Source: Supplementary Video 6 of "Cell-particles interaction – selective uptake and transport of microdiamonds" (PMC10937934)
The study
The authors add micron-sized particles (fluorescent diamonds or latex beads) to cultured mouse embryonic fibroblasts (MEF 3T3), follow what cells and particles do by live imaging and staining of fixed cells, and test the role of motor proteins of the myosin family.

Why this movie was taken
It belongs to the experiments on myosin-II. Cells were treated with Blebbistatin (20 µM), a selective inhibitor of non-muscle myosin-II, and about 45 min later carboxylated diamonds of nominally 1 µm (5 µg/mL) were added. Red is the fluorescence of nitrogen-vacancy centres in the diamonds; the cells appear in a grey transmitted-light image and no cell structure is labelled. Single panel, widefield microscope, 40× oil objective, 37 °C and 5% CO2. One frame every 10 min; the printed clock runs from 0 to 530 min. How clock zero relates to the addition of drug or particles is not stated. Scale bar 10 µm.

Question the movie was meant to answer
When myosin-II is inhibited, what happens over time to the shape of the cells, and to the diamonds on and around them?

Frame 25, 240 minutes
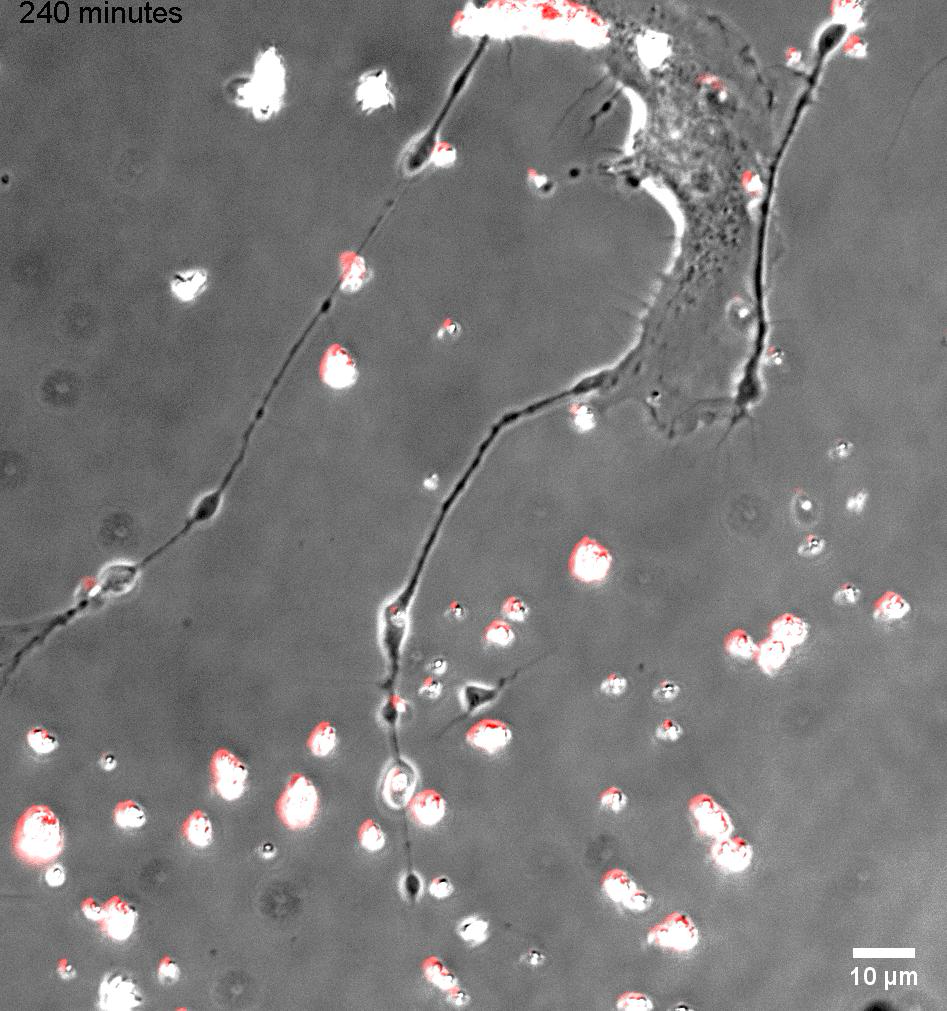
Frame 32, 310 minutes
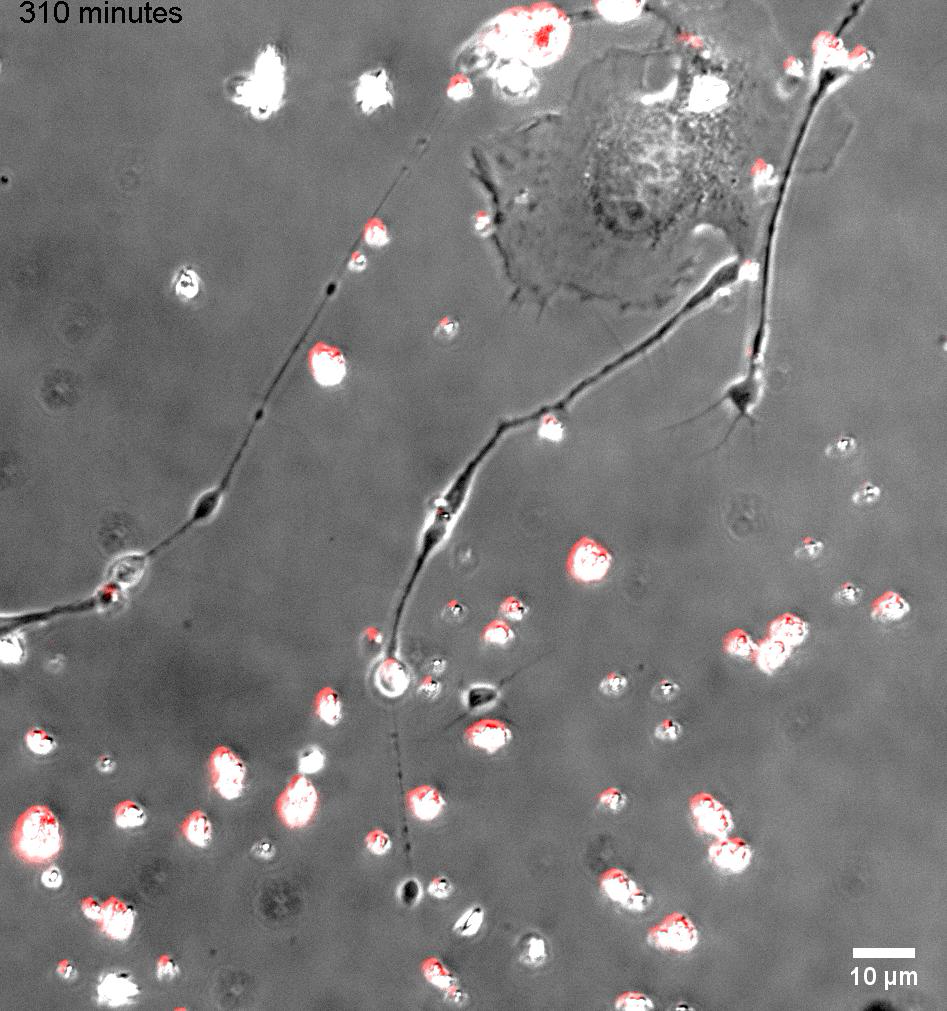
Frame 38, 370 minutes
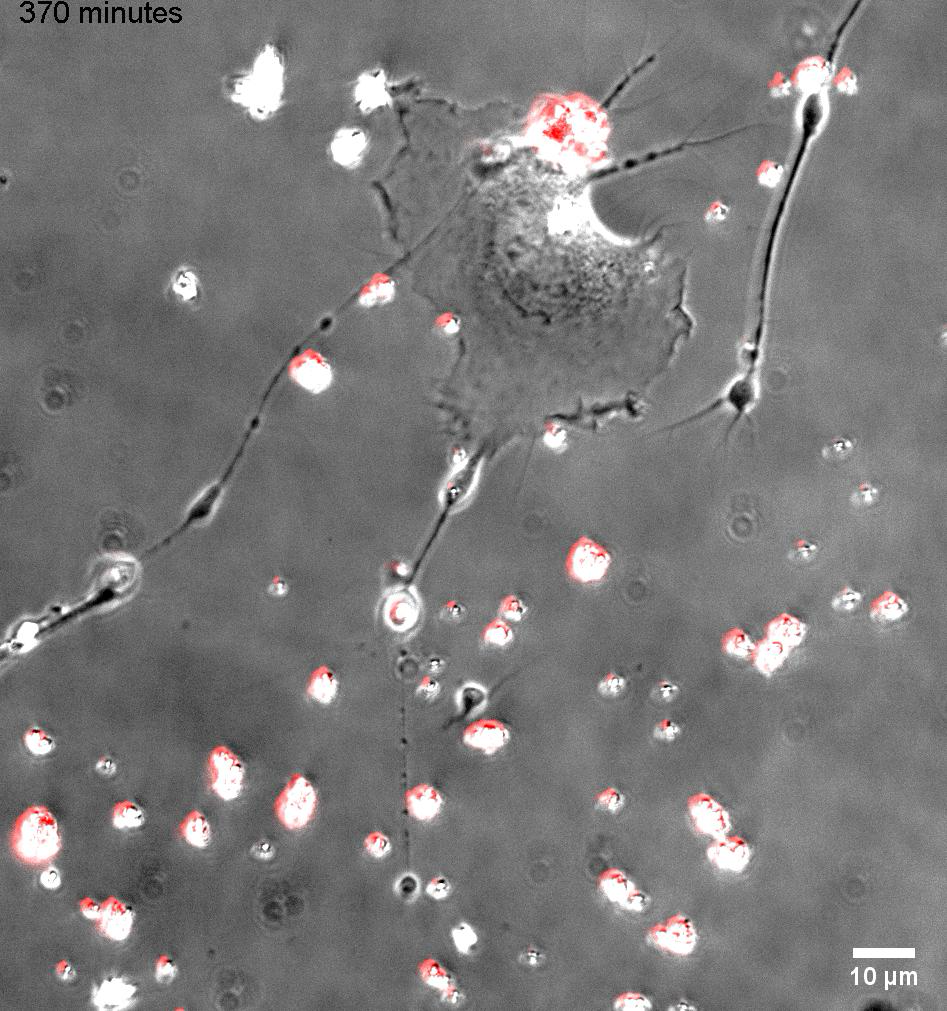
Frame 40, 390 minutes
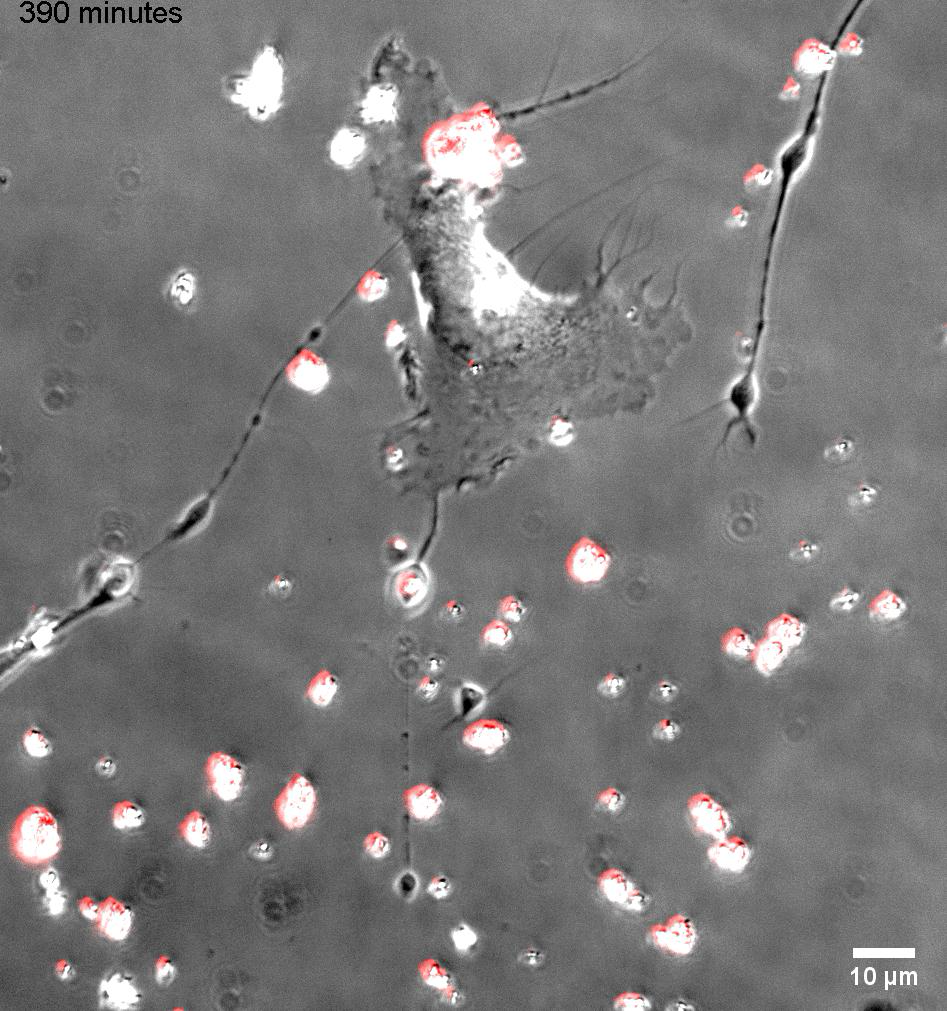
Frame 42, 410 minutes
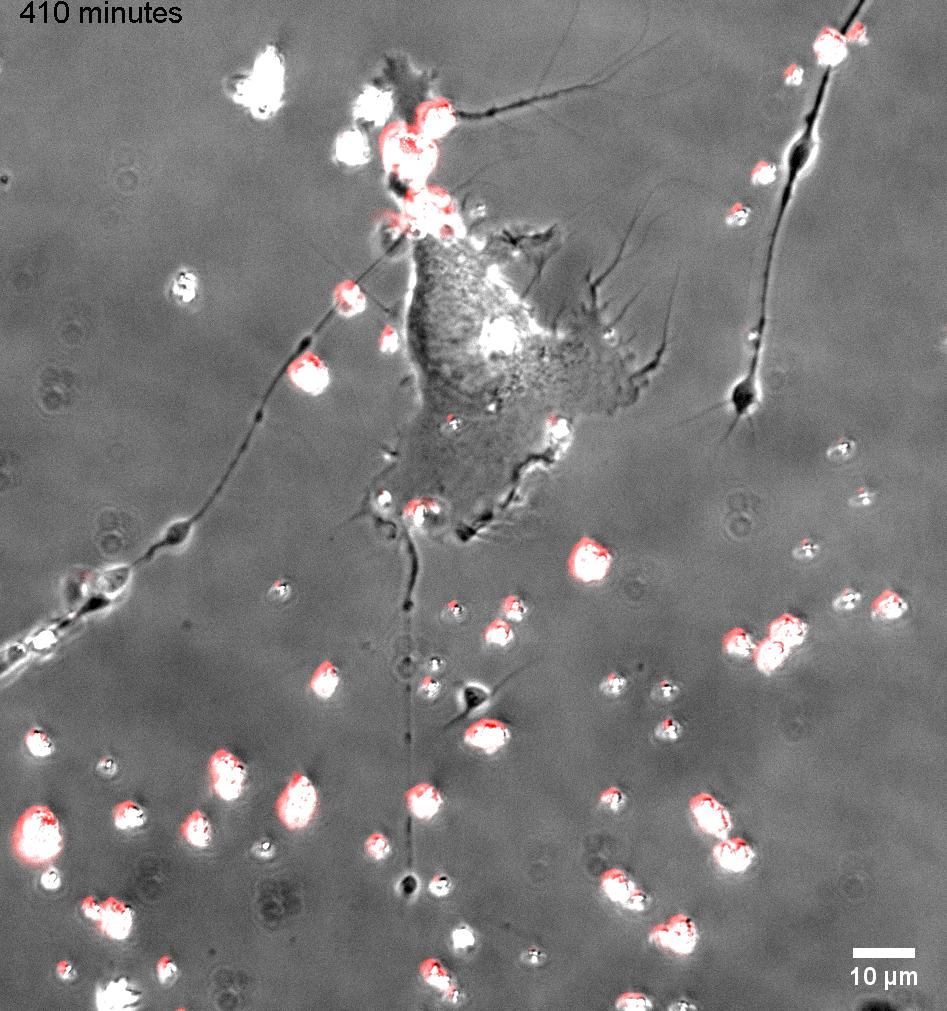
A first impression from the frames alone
A diamond-centred swelling climbs about 50 µm up the tail while the tip stays attached. Seen: the foot remnant and its diamond round up by about 240 min. The round, bright-edged body then travels bodyward with the diamond at its centre until it meets the sheet near 400-410 min, leaving a thin beaded thread to a fixed tip. Inference: cargo and cytoplasm are retrieved without detachment and apparently without normal contractility. This differs from the expected case, in which myosin-II shortens the tail. Membrane tension, a pressure difference, microtubule motors or residual myosin could drive it. The centred diamond suggests it is wrapped or inside a compartment, but this is unproven.

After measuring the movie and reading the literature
Diamond-bearing bulge creeps up a cell's tail
In one fibroblast treated with a myosin-II blocker, a bulge that appears to hold a diamond creeps about 43 µm up a long tail in about three hours while the tip stays stuck down; the authors already show this same event in their Fig. 3b.

Untested first: nothing in these movies labels membrane, cytoplasm, microtubules or contractility, so the driving force and the diamond's enclosure stay open.

What is seen is real, in one tail of one cell. After Blebbistatin the remains of a foot round up around a diamond at about 210-240 min, and the bright-edged swelling creeps towards the body. Its distance from the tip grows from 10 to 54 µm between frames 22 and 41, about 0.23 µm per minute, while the tip stays within about 0.8 µm. Drift is at most 2.3 px. A thin thread, weaker than the process ahead but clearly above background, remains behind.

Two details were missing from the first reading. A second swelling and a side-lying diamond also move bodyward, 3 of 3 tracked objects. And the meeting is mostly the sheet's doing: from frame 33 to 41 the swelling covers about 15 µm while the gap closes from about 73 to 2.5 µm.

I infer that the tail's contents retract as a bulb, but only at about 50%. Against it, the two swellings do not keep a constant spacing. In Video 8, a swelling without a visible bead moves about 23 µm in 100 min past a side branch that stays put, which looks like a bulge sliding along the tail. That event also shows that a particle is not necessary, which weakens motor transport of the diamond. Swellings on the left-hand tail stay roughly in place, so travel is not general.

A bodyward-moving swelling appears in 2 of 5 other movies, one event each. I did not see one in Videos 9 or 12, and the untreated movie has no long tail to compare.

The paper already reports the event. Fig. 3b shows this tail, with arrows on the moving vesicle and the fixed tip, and its legend gives the three hours, the entry and the fixed length. Figs 4e-h and Supplementary Fig. 10 show myosin-X, and one diamond, in fixed tail swellings. A supplementary note says the authors cannot tell control from chance. Bulges around enclosed particles in membrane tubes are known elsewhere. What is left is modest: a speed, the joint movement of neighbours and the sheet's share of the approach.

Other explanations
1. A bulge sliding along a stationary tube, driven by membrane tension or pressure. For: the Video 8 event, 1 of 1 bead-free swelling followed, moves past fixed landmarks; varying gap here; rounded body and beaded thread. Against: the process behind the swelling here is clearly thinner than ahead. Force untested. About 30%.
2. Motor transport of an enclosed diamond (myosin-X suggested by the authors; dynein possible). For: myosin-X is present in tail swellings (Fig. 4e-h; Supplementary Fig. 10). Against: slow speed, neighbours moving too, a bead-free swelling moving at a similar rate. Presence is not function. About 17%.
3. The diamond slides outside, independently of the swelling. Against: red signal and swelling stay together in frames 23-41. Outside attachment to the swelling is not excluded: the red image is offset and there is no depth. Independent sliding about 3%.
4. Drift, repeated frames or display artefact. Against: checks. Under 1%.

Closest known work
PMC10937934 (source, opened): same event, cell, fixed tip and entry. Left over: a track with speed, joint movement of neighbours, and the sheet's share.
PMC6334941 (opened): theory of a solid particle enclosed in a membrane tube of fixed length, citing bulges at organelles and silicon microparticles in tunnelling nanotubes. Same geometry; differs in being a model of thin tubes, not a Blebbistatin tail.
Not opened, abstracts only: PMC11706780 (axon pearling changed by myosin-II inhibition); PMC7617726 (swellings on retraction fibres); PMC9635824 (dynein-driven microtubule flow in neurites).

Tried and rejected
Automatic red-centroid tracking worked for the swelling and side diamond early on, failed for the small diamond in the upper swelling, and switched targets at frame 33; later positions are by eye. Drift and duplicate frames rejected. Need for a particle inside: not required in the one bead-free event. Rigid towing of all objects: rejected by the varying gap. Retraction as the only mode of movement: rejected by Video 8. Searches found no closer match.

